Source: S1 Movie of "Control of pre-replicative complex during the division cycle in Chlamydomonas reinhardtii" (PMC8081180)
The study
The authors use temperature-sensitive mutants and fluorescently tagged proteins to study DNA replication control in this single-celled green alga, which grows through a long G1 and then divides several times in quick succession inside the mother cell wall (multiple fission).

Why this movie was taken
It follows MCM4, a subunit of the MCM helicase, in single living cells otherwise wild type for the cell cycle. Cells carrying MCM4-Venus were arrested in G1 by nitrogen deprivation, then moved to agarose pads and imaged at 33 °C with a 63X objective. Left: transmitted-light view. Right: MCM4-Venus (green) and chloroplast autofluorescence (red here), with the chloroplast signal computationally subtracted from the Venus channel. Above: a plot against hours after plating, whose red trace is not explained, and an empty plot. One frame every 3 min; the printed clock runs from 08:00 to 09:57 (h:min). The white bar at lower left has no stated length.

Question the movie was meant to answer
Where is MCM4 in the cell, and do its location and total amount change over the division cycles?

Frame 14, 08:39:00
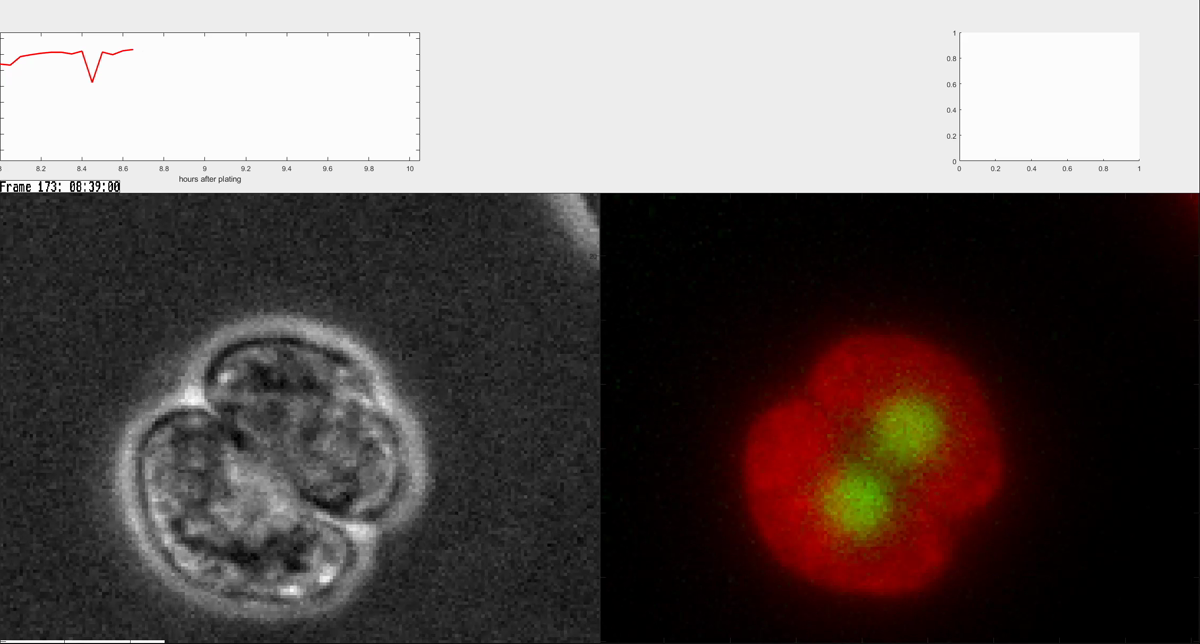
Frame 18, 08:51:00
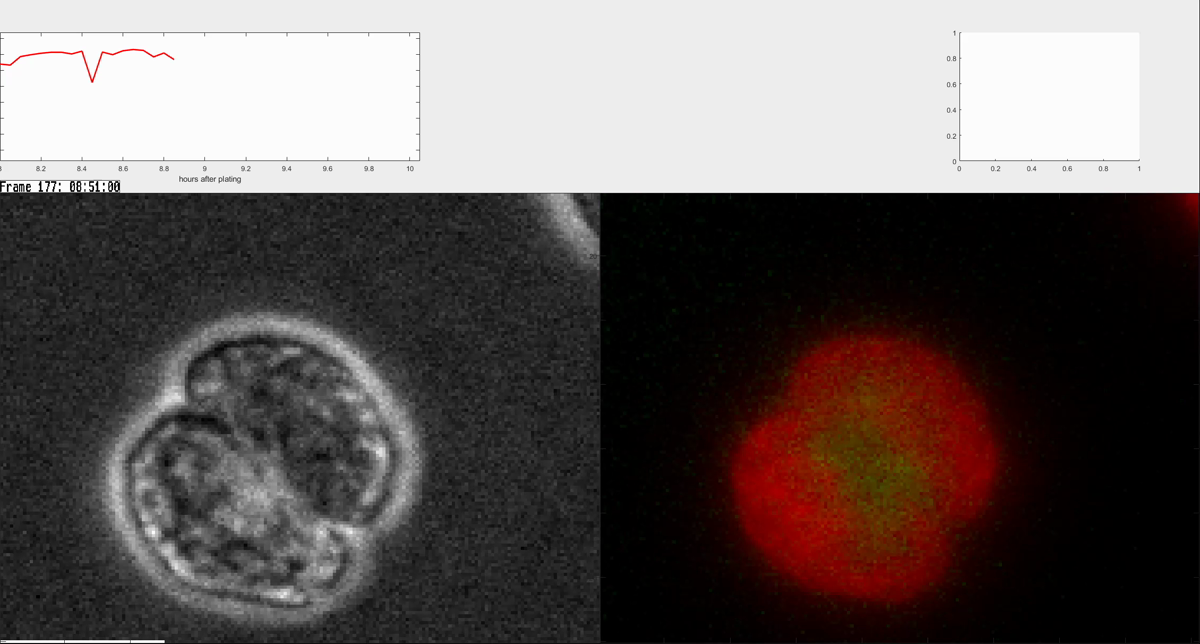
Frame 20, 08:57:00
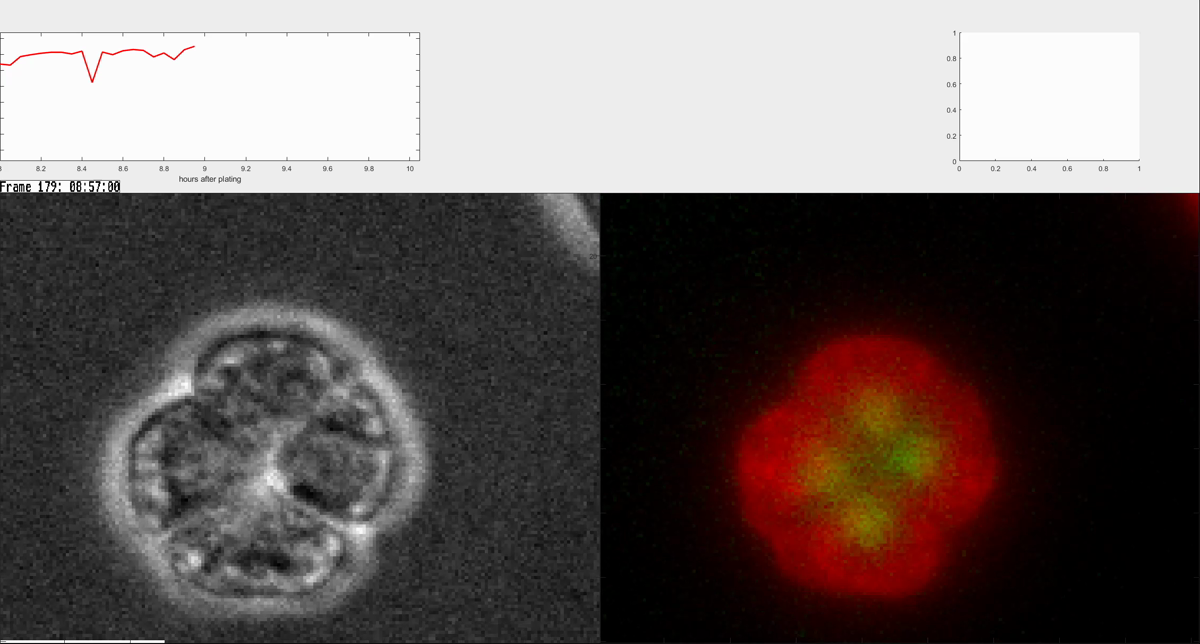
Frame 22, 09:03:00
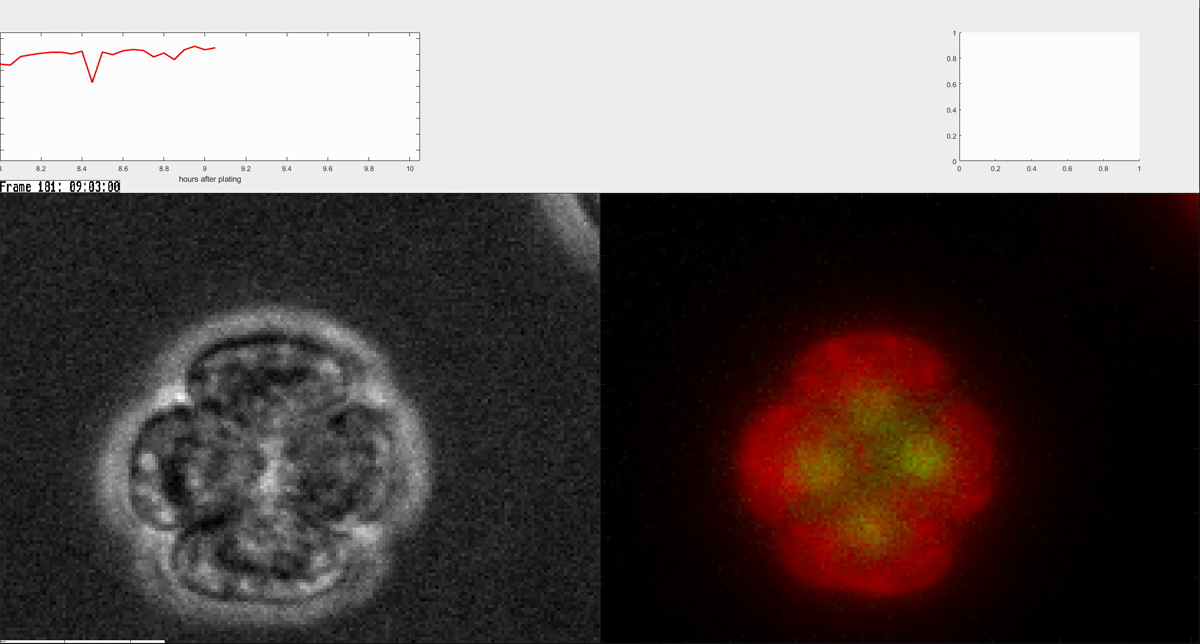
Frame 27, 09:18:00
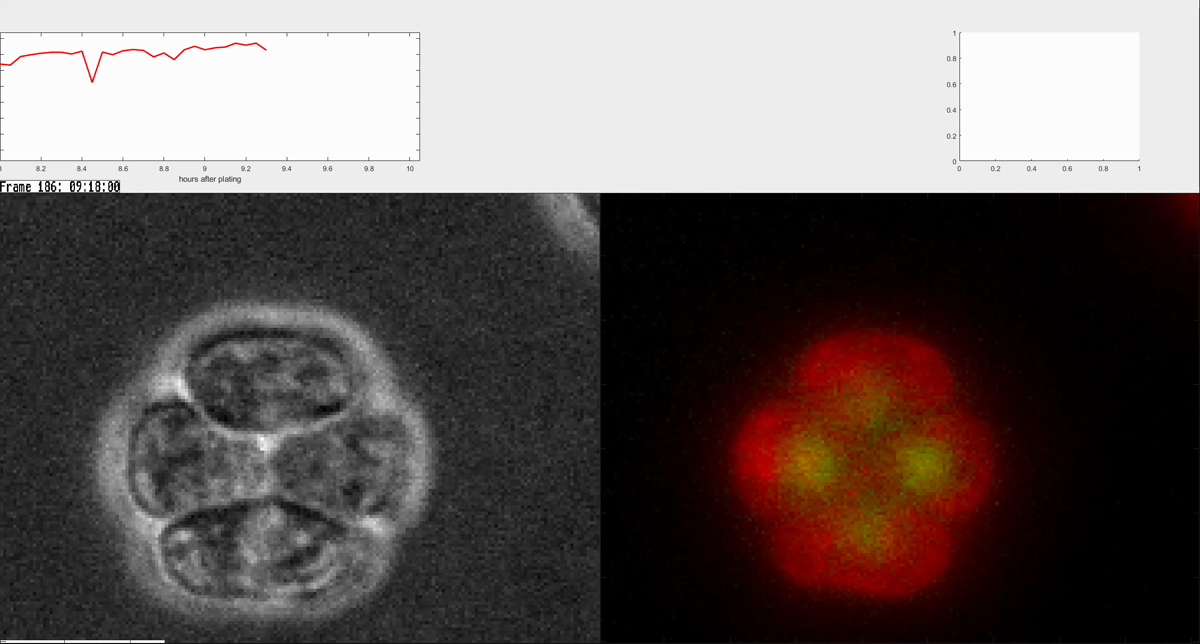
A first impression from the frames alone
Shallow cortical notches appear before MCM4 release, one of them where the next furrow later forms. Seen: the upper-right daughter flattens on its outer side by 08:36 and has a shallow notch at 08:39. The notch is smoothed by 08:48-08:51 as MCM4 leaves the nuclei. When this daughter cleaves (08:57-09:00), the new boundary meets the outer edge at nearly the same place. At 09:48 the top cell has a similar notch near the middle of its outer edge, and its MCM4 patch fades by 09:57. Both notches come about 9-12 min before dispersal. The notes called each one a passive shape change; taken together they suggest the cortex is marked or briefly contracts at the future division site before mitosis, then relaxes. Known: in Chlamydomonas, microtubule arrays linked to the basal bodies foreshadow the cleavage plane. A visible, reversible indentation before nuclear release is not in the background. Caution: two events in one cell lineage, and the second notch is seen in one frame with no later furrow to compare.

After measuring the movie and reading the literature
A dent briefly precedes one new division furrow
In one of four second-division daughter cells in two movies of a green alga, the outer edge dented 9 to 15 minutes before the nucleus released its tagged protein and later cleaved at nearly the same place, while the second dent reported is too faint to trust.

What went against the claim comes first. Of four second-division daughters whose cleavage is filmed, in two movies, one dented beforehand. Its sister did not, and neither S5 daughter did by eye. The second notch reported is near the noise. Tests in many cells, at finer time steps and with cytoskeletal markers, cannot be run here.

Chlamydomonas divides several times inside one wall, each cleavage starting as a dent at the cell edge. The first reader proposed that the cortex dents before mitosis, relaxes as MCM4 leaves the nucleus, and is later cleaved at the same site.

One dent is real. The upper-right daughter of S1 flattens at frame 12, is dented at 13-15 and looks smooth at 17-18. Its depth below the convex hull rises from 0.1-0.3 px to 3.1, 1.5 and 3.2 px, falls to 0.9-1.2 px in frames 16-19, and rises to 2.5-5.0 px once it cleaves. Dent and furrow lie at 30-32 and 30-36 degrees; a chance match has odds of about one in five. A second edge trace finds the dent at 13 and 15, barely at 14, and misses the real furrow, so it is weak support. Focus does not jump. MCM4 disperses at frame 18, so the dent leads by 9-15 min.

The second dent, at frame 37, is about 1 px, like the halo values at frames 29-32, and no later furrow is filmed. The sister daughter stayed at 0.4-1.0 px before reaching 3.4-7.1 px as it cleaved.

The Ble-GFP movie helps only in part. Its undivided cell is notched at the front before dispersal at frame 76, but the measure there is too noisy to show relaxation: the frames that look relaxed read 4.6 and 6.3 px, and a notched one 3.7 px. Vesicles lie beside it. In cdc27-6 an indentation follows dispersal instead.

The source paper does not mention early dents; Fig 6 marks division sites only at cytokinesis. PMC9448001 reports that cells without cyclin B function form an initial notch without a spindle, so a notch before mitosis is a known kind of event. The paper it cites for the notch could not be opened.

What is seen is one daughter that dented, became shallower and cleaved at about the same angle. That this was an early, variable furrow attempt is inferred, at about 50%; a passive deformation that happens to match is about 35%. That the cortex is marked for division is untested.

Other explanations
(1) Passive deformation or slow turning inside the wall, matching the later site by chance: about 35%. For: absent in the sister; top cell fluctuates by about 1 px; the first furrow drifts in angle over f5-15 (a check map). Against: agreement within about 6 deg in a 56 deg window, chance about 0.2 for a single event, higher if dents favour mid-cell; this is weak evidence. (2) Contractile vacuole or other organelle at the edge: about 10%. For: bright spot at the edge in f12-13; round vesicles at the S5 front in f72-77. (3) Focus or contrast artefact: about 5%. Against: steady focus measure, edge and halo both bend. These, with the best reading, sum to 100%; a reversible site-marking contraction is a narrower form of the best reading (see novel case).

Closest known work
PMC9448001 (opened by passages): live imaging at 3 min. Same: an 'initial cellular indentation (the notch)' can form without a spindle. Differs: cycb1 arrest, at the anterior EB1 focus; the passages read describe no wild-type dent that relaxes and re-forms. What is left as possibly new is only that order of events, in one daughter. PMC3273483 (opened, keyword search without a match): by its abstract, IFT proteins go to the cleavage furrow. PMC4247570, cited for the notch, is not in the open collection, so it may already describe this. PMC5717801 not opened. Microtubule bands predicting the plane: established knowledge, not checked here.

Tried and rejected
Both notches leading dispersal by 9-12 min: rejected, since the second is near noise. S5 as a full repeat: rejected. Its front-end values are 6.5, 3.7, 5.3, 6.6, 12.5, 9.9 px (f69-74), 4.6 and 6.3 (f75-76), 2.9, 4.7, 13.8 (f77-79), and 0.8-2.8 px at f86-88 although a furrow is plainly visible, so the front-end measure is too noisy to show relaxation. S5 posterior end: flattening by eye near f70-74 but only 0.2-1.1 px before the furrow at f77 (3.6 px). S2 (cdc27-6): indentation deepens from about f22, after Venus dispersal by f16, and is shallower much later: the opposite order. A sagitta measure was dominated by the first furrow. The first S1 division cannot be tested: the movie starts one frame before dispersal. The outer edges of the other three cells at the four-cell stage were not measured separately.

